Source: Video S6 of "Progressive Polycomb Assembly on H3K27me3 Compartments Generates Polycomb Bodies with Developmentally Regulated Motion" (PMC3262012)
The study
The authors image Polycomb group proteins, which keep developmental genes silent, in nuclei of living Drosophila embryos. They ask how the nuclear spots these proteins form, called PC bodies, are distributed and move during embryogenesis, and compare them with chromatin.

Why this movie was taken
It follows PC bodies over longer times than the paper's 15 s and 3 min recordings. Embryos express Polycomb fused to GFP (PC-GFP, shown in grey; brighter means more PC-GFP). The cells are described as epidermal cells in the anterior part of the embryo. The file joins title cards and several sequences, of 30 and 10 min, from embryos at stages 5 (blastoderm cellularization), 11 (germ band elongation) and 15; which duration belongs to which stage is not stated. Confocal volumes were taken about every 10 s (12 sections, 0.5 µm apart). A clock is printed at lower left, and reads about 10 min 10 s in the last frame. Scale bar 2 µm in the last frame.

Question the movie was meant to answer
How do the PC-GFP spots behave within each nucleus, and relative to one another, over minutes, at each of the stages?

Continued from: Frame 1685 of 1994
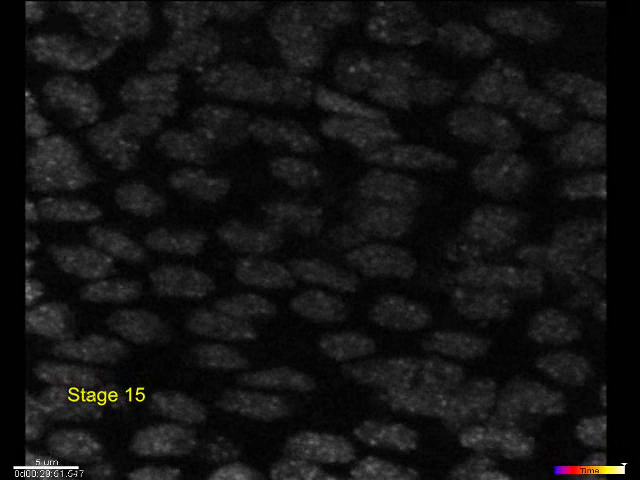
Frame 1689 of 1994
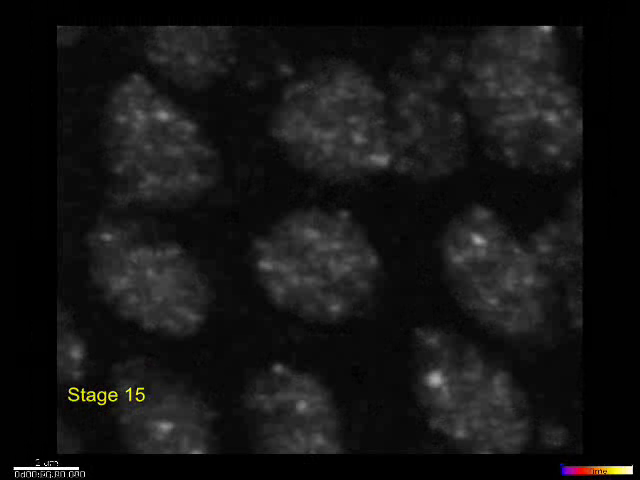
These are different nuclei in a second stage 15 recording, with the clock back at zero, so none of the contrast is a response. The earlier run ended at about 30 min with the epidermis still cohesive and no mitotic dispersal seen.

At higher magnification, each nucleus holds Polycomb at several levels: a nucleoplasmic pool, many faint specks, and usually one to four brighter bodies about 0.3-0.5 µm across. The brightest probably mark large or clustered silenced loci, perhaps with paired homologues, and the specks smaller targets, although noise adds to that texture.

Many bright bodies lie toward an end or margin of their nucleus. The central, rounded nucleus has several at or near its edge, two about 2.5 µm apart, while two neighbours each carry a dominant body near one end. Peripheral anchoring is possible, but projection makes it uncertain. These nuclei, about 3.5-4.5 µm long, look rounder and less crowded than before, so whole-nucleus motion may be easier to separate from body motion, which cannot be judged yet.

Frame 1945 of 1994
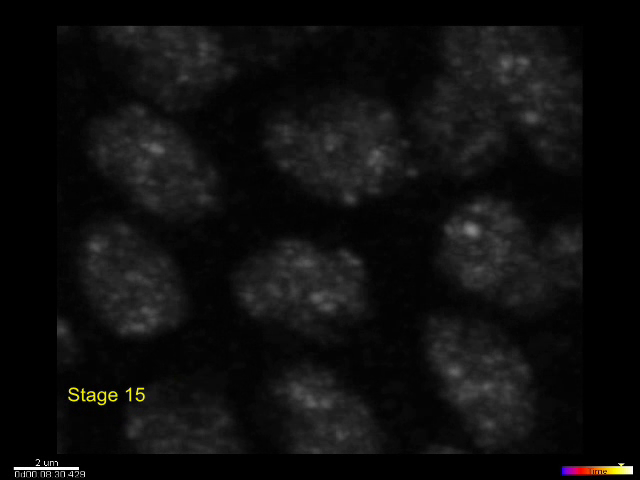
Several PC bodies now keep their place in the nucleus for most of 8.5 minutes, so stage 15 chromatin appears to confine them more tightly than at stage 5. Bodies bright enough to follow shift typically about 0.3 µm relative to the nuclear centre in 2 minutes, against about 0.6 µm in the second stage 5 recording, although the larger, more deforming stage 5 nuclei contribute to that difference. Nuclei here shift by only about 1 µm or less, making this easier to judge. One nucleus keeps its dominant body at the same end throughout, and the nucleus below it keeps one along the same side. In the central nucleus, a pair near one margin stays about 0.8-1.2 µm apart for nearly 6 minutes, opposite a third body some 2.3-2.6 µm away. The pair then becomes indistinct as the nucleus flattens and that margin indents, bringing the two sides closer.

This fits bodies riding on chromatin that moves less as cells differentiate, though links between views can fail where spots fade.

Brightness is less stable than position: one body brightens strongly by 1.3 minutes, then gives way to fainter spots. Depth changes or Polycomb exchange could explain this; the overall dimming is probably bleaching.

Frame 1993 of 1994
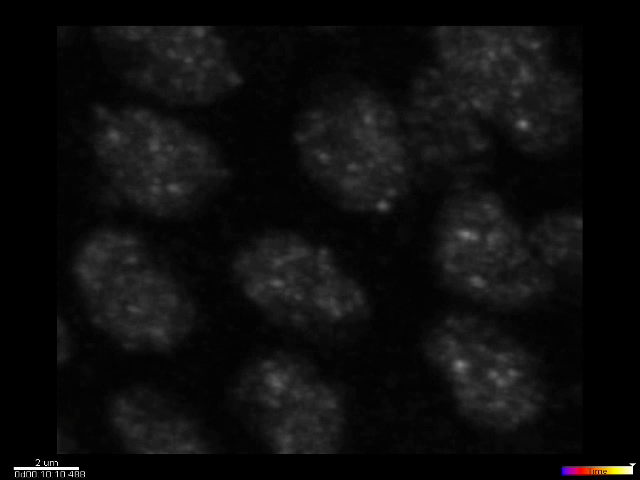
The stage 15 bodies stay confined through the last 100 s, while the nuclei around them remain pliable. The two dominant bodies followed earlier end within about 0.3 µm of where they began, one at its nuclear end, the other along the same side. Both flicker in intensity; the first dims by 9 min, then brightens again by 9.8 min, so its locus persists while depth or bound Polycomb varies.

The upper central nucleus changes most: in about 50 s it goes from roughly 4.7 µm wide to an upright oval 3.4 µm wide, by turning or being squeezed. A body at its lower edge shifts about 1 µm yet stays at that edge, as expected if it is attached to peripheral chromatin, although projection leaves this open. Two bodies in another nucleus stand out at 8.8 min but become indistinct by 9.8 min, too briefly to call disassembly.

Across the movie, bodies mostly move with their nuclei and flex locally, apparently less at stage 15 than at stage 5. No fusion or split was certain.

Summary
Polycomb, the chromatin reader of PRC1, exists here as a nucleoplasmic pool and as local concentrations, the PC bodies, probably on silenced loci.

At stage 5 (recordings of almost 20 and 10 min) most PC-GFP is diffuse, with a few bodies per nucleus. Envelopes notch and smooth over minutes, and the first field shears from about 14 min. Bodies travel with their nuclei and often keep to one region, but their arrangement changes within minutes.

At stage 11 (30 and 10 min) most nuclei hold several compact bodies. In the first recording, nuclei entering mitosis turn patchy and then lose their Polycomb to a cell-wide haze. About 4 min later it begins returning to daughter nuclei, which by 11-12 min are as bright as their neighbours but have only faint spots. Interphase neighbours keep their bodies.

At stage 15 (30 and 10 min) nuclei contain many small bodies. The epidermis moves about 0.6 µm/min for 20 min, then about half as fast and in a changed direction. In the last recording, dominant bodies keep their places for about 10 min as their nuclei deform.

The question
The movie answers it partly. At all three stages, bodies mostly ride with their nuclei and move within limited regions, as chromatin tethering predicts. At stage 5, arrangements persist for half a minute (frames 341-349) but change over several minutes (353-609), although a cluster can keep to its half of the nucleus. At stage 11, some bodies hold a margin or end while pairs change spacing (1021-1313), and mitosis disperses bodies altogether (657-965). Confinement looks tightest at stage 15 (1689-1993).

In the three 10 min recordings, bodies bright enough to follow shift typically about 0.6, 0.5 and 0.3 µm relative to the nuclear centre in 2 min at stages 5, 11 and 15, and about 0.8, 0.6 and 0.4 µm in 4 min. This slow, flattening spread is what confined motion predicts. The trend is suggestive rather than firm: few nuclei were sampled, easily followed bodies are favoured, stage 5 nuclei are larger and deform more, and rotation was not removed. The finer spot pattern fades to roughly a third of its short-term similarity within 6-7 min at stages 5 and 15 alike, with Polycomb exchange, depth and noise all contributing.

Bodies sometimes approach or separate, but projection, depth and exchange mimic fusion, so I saw none that was certain.

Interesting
1. After division, Polycomb refills daughter nuclei before distinct bodies return (first stage 11 recording). By about 11 min the daughters match or exceed their neighbours in brightness, yet until about 15 min their spots stand out only about half as much. Import may precede rebinding or clustering on targets. Bleaching alone cannot explain this, since neighbours share it, but the small, dense nuclei could mask spots. Imaging PC-GFP with a histone and an envelope marker through mitosis, plus FRAP in daughters, would test it.

2. Stage 5 envelopes indent for minutes while bodies rearrange. Cytoskeletal pushing may stir silenced chromatin and help loci meet. The deformation is clear; its cause and effect are guesses. Acute microtubule depolymerization, with body tracking after correction for nuclear rotation, would test this.

3. Several persistent bodies, especially at stage 15, lie at a nuclear end or margin, and one stays at its edge as the nucleus narrows. Peripheral anchoring might help confine them. I am unsure, because projection can mislead. Three-dimensional distances to a labelled lamina, and lamin or nuclear pore depletion, would test it.

